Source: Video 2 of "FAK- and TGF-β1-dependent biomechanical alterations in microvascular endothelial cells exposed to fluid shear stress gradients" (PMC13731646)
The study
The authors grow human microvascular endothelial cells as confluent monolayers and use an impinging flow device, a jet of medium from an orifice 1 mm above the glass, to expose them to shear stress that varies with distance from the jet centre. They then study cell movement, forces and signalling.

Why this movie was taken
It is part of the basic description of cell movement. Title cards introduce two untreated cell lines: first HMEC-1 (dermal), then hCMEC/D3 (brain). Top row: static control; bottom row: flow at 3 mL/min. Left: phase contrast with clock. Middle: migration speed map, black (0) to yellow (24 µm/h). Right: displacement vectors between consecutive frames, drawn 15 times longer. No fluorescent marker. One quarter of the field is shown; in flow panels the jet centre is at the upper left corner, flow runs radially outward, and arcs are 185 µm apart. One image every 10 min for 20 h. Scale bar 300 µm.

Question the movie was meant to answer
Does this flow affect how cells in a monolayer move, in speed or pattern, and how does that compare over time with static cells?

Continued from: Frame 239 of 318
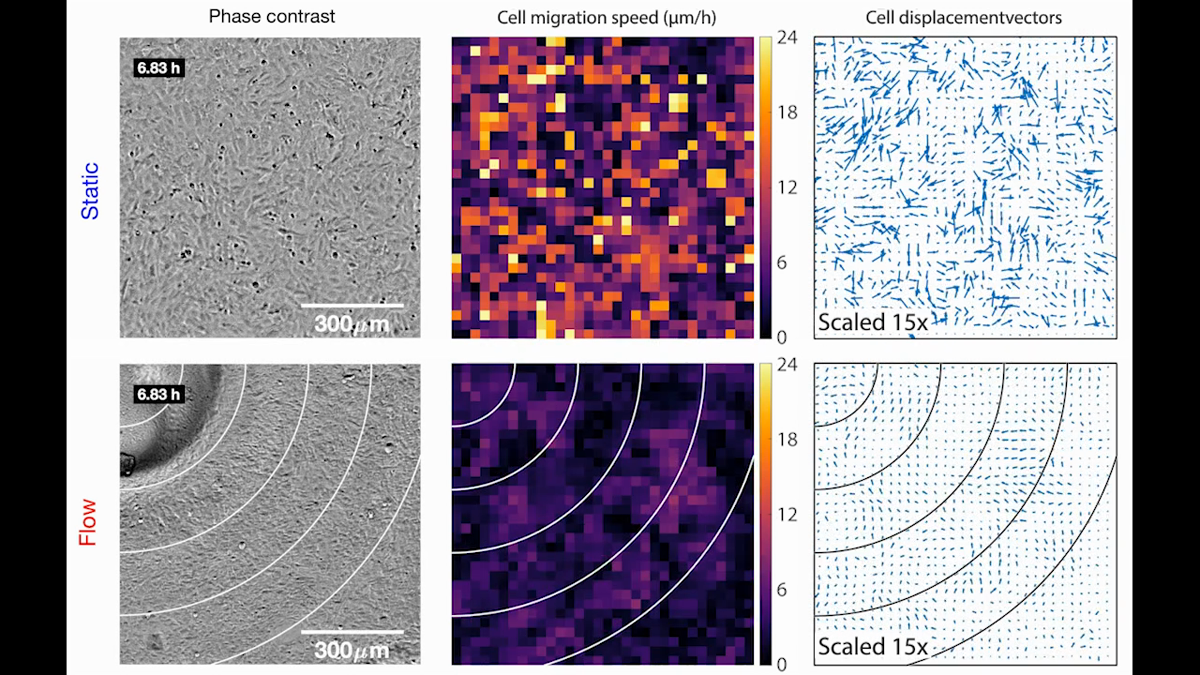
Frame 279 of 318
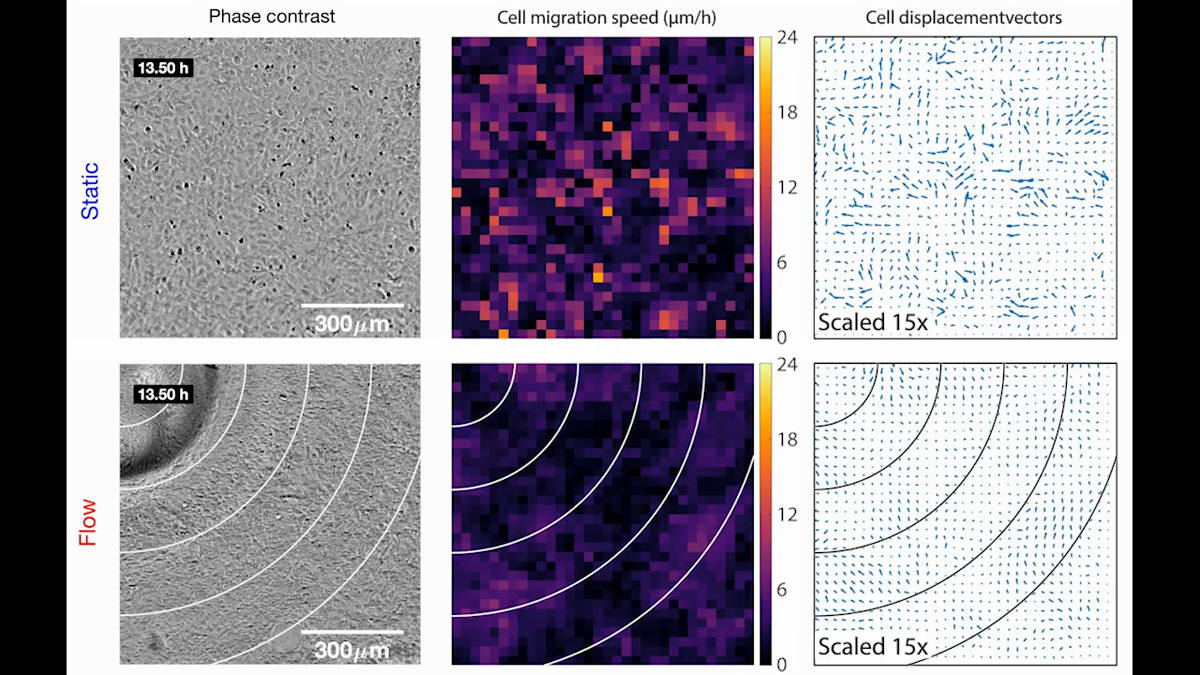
The static brain endothelial cells keep slowing, so the gap to the flow-exposed sheet shrinks mainly from the static side. Their average halves from about 8 to 4 µm/h; patches at the 24 µm/h ceiling are already sparse by 8 to 9 h, and by 13.5 h most of that sheet is below about 8 µm/h. The dermal static cells still kept more than half of their peak speed at this age, while these have lost two thirds. The cells also look less spindle-shaped and more evenly packed than at the start, which fits crowding or maturing junctions, though depleted medium could add to it.

Under flow the cells stay mostly quiet, apart from brief, broad episodes that hop between radii: beside the jet centre at 7 and 7.8 h, beyond the third arc at 9 h at about 12 to 16 µm/h, elsewhere in the next intervals, and most widely at 11.2 to 11.3 h, when their average briefly equals the static one. At 9 h the displacements curl around a nearly still point, and some later patches point toward the jet, but no direction lasts. Coupled neighbours could shift together like this, but such sudden, wide episodes could also be refractive distortion in the flowing medium. They fade by 13.5 h, so shear level alone does not explain them, and no lasting revival or radial migration is established.

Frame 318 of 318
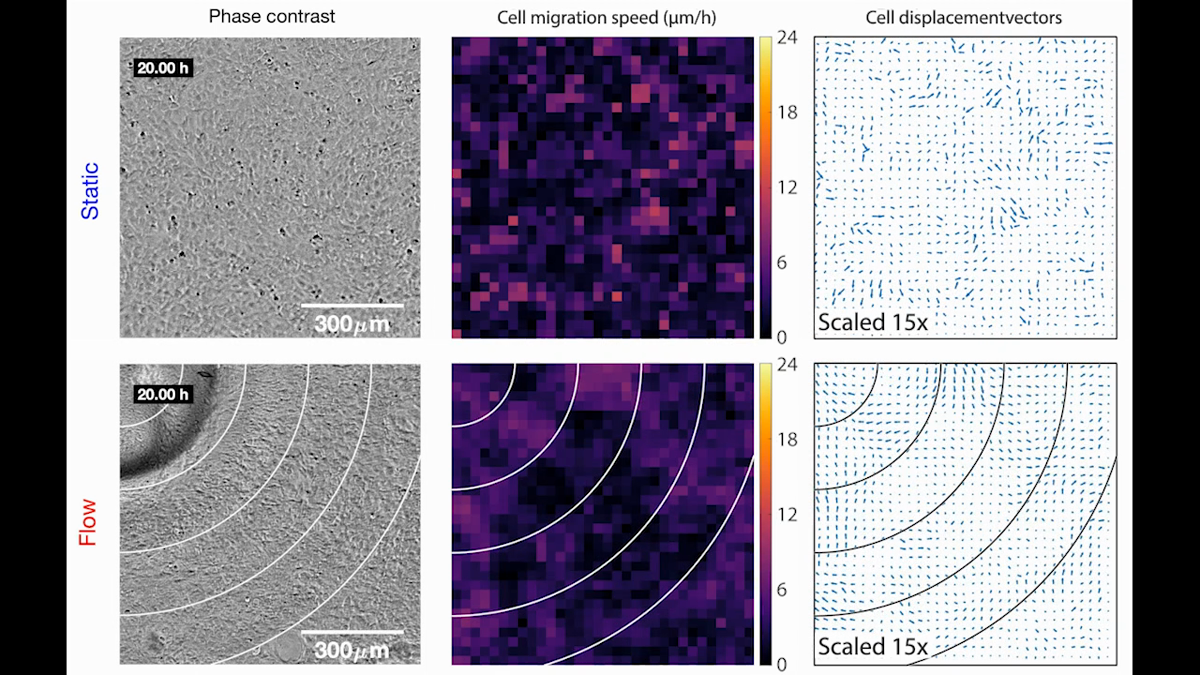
The static brain endothelial cells slow down to the level of those under flow: both sheets average about 3 µm/h from roughly 17 h, so the early difference in motility has gone by 20 h. A few static spots still reach about 12 to 16 µm/h at 14.5 h, but most of that sheet ends below about 7 µm/h. Dark loose bodies remain there although speed-ceiling squares have vanished, which weakens my guess that they produced much of the early static signal. The static cells are now compact and closely packed where they began as spindles, so maturing junctions or crowding more likely settle the sheet.

Cells under flow stay mostly quiet. Faint, smooth patches of about 7 to 9 µm/h appear around the outermost arc at 14.5 and 16.8 h, then mainly between the first and third arcs at 15.3, 17.8 and 20 h, with none joining into a ring. Coupled neighbours shifting together or optical distortion could each explain them.

Unlike the dermal line, hCMEC/D3 shows no strong late revival. Across both lines, flow accompanies early quiet without lasting radial guidance, though one culture per condition cannot prove that shear causes it.

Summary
Confluent endothelial cells push and pull on their substrate while junctions tie them to neighbours, so local groups move together. Static HMEC-1 cells averaged 11 to 12.5 µm/h for about five hours, then slowed steadily to 6 µm/h by 16 h. HMEC-1 cells under flow averaged about 5 µm/h from the first intervals, dropped abruptly to 3.5 µm/h just after 5 h, and regained 6 µm/h by 20 h, matching the static sheet.

Static hCMEC/D3 cells rose to 12 µm/h at about 2 h, then slowed earlier and further, to 3 µm/h by 17 h, while changing from spindles to compact, closely packed cells. Those under flow fell to about 3 µm/h within half an hour and stayed there, apart from brief, broad episodes of moderate movement. Shear may raise adhesion or contractility through mechanosensors known from other endothelia, while crowding or junction maturation probably slows the static sheets. The movie shows none of these mechanisms directly.

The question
In speed, yes, early on: under flow both lines move at less than half the static speed for most of the first seven hours (HMEC-1, frames 40 to 80; hCMEC/D3, frames 205 to 239). The gap then closes, in HMEC-1 because static cells slow and flow-exposed cells speed up (frames 120 to 159), in hCMEC/D3 because static cells slow (frames 279 to 318).

In pattern, static movement is patchy and variable in direction. Flow imposes no lasting ring, and no persistent radial migration could be established; small net drift toward or away from the jet cannot be separated from image drift here. With one culture per condition, different phase contrast and no period before flow, this movie alone supports an association. A companion recording of the same lines (Supplementary Video 3) adds that period: when flow starts at 5 h, the sheets slow from about 3.5 to 2.6 µm/h (HMEC-1) and 5.4 to 3.9 µm/h (hCMEC/D3), while static sheets barely change over the same hours. That makes a real effect of flow likely. Flow also reduced cell displacement in confluent stem-cell-derived human brain endothelium (PMC5543552).

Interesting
First, HMEC-1 cells under flow regain speed after about 15 h. They may be adapting to shear, or weakening junctions may be freeing them. I am unsure it is general: image contrast rises over the same hours, many late displacements share one direction, and the companion HMEC-1 recording shows no such revival during 20 h of flow. Longer replicates with fixed beads, live VE-cadherin and a viability dye would separate these.

Second, both static sheets slow without shear, hCMEC/D3 earlier and more completely. Junction maturation, crowding or medium depletion could do this, so culture age must be separated from flow. I am fairly sure of the slowing. Counting nuclei, staining junctions, refreshing medium and starting flow at different culture ages would test it.

Third, hCMEC/D3 cells under flow move in broad patches that turn smoothly and hop between radii from one interval to the next. Neighbouring speeds are far more alike than in any other sheet here, but only modestly so under flow in the companion recording. Stronger mechanical coupling is possible, yet optical distortion is at least as likely. Tracking labelled nuclei alongside fixed beads, then weakening VE-cadherin adhesion, would distinguish them.

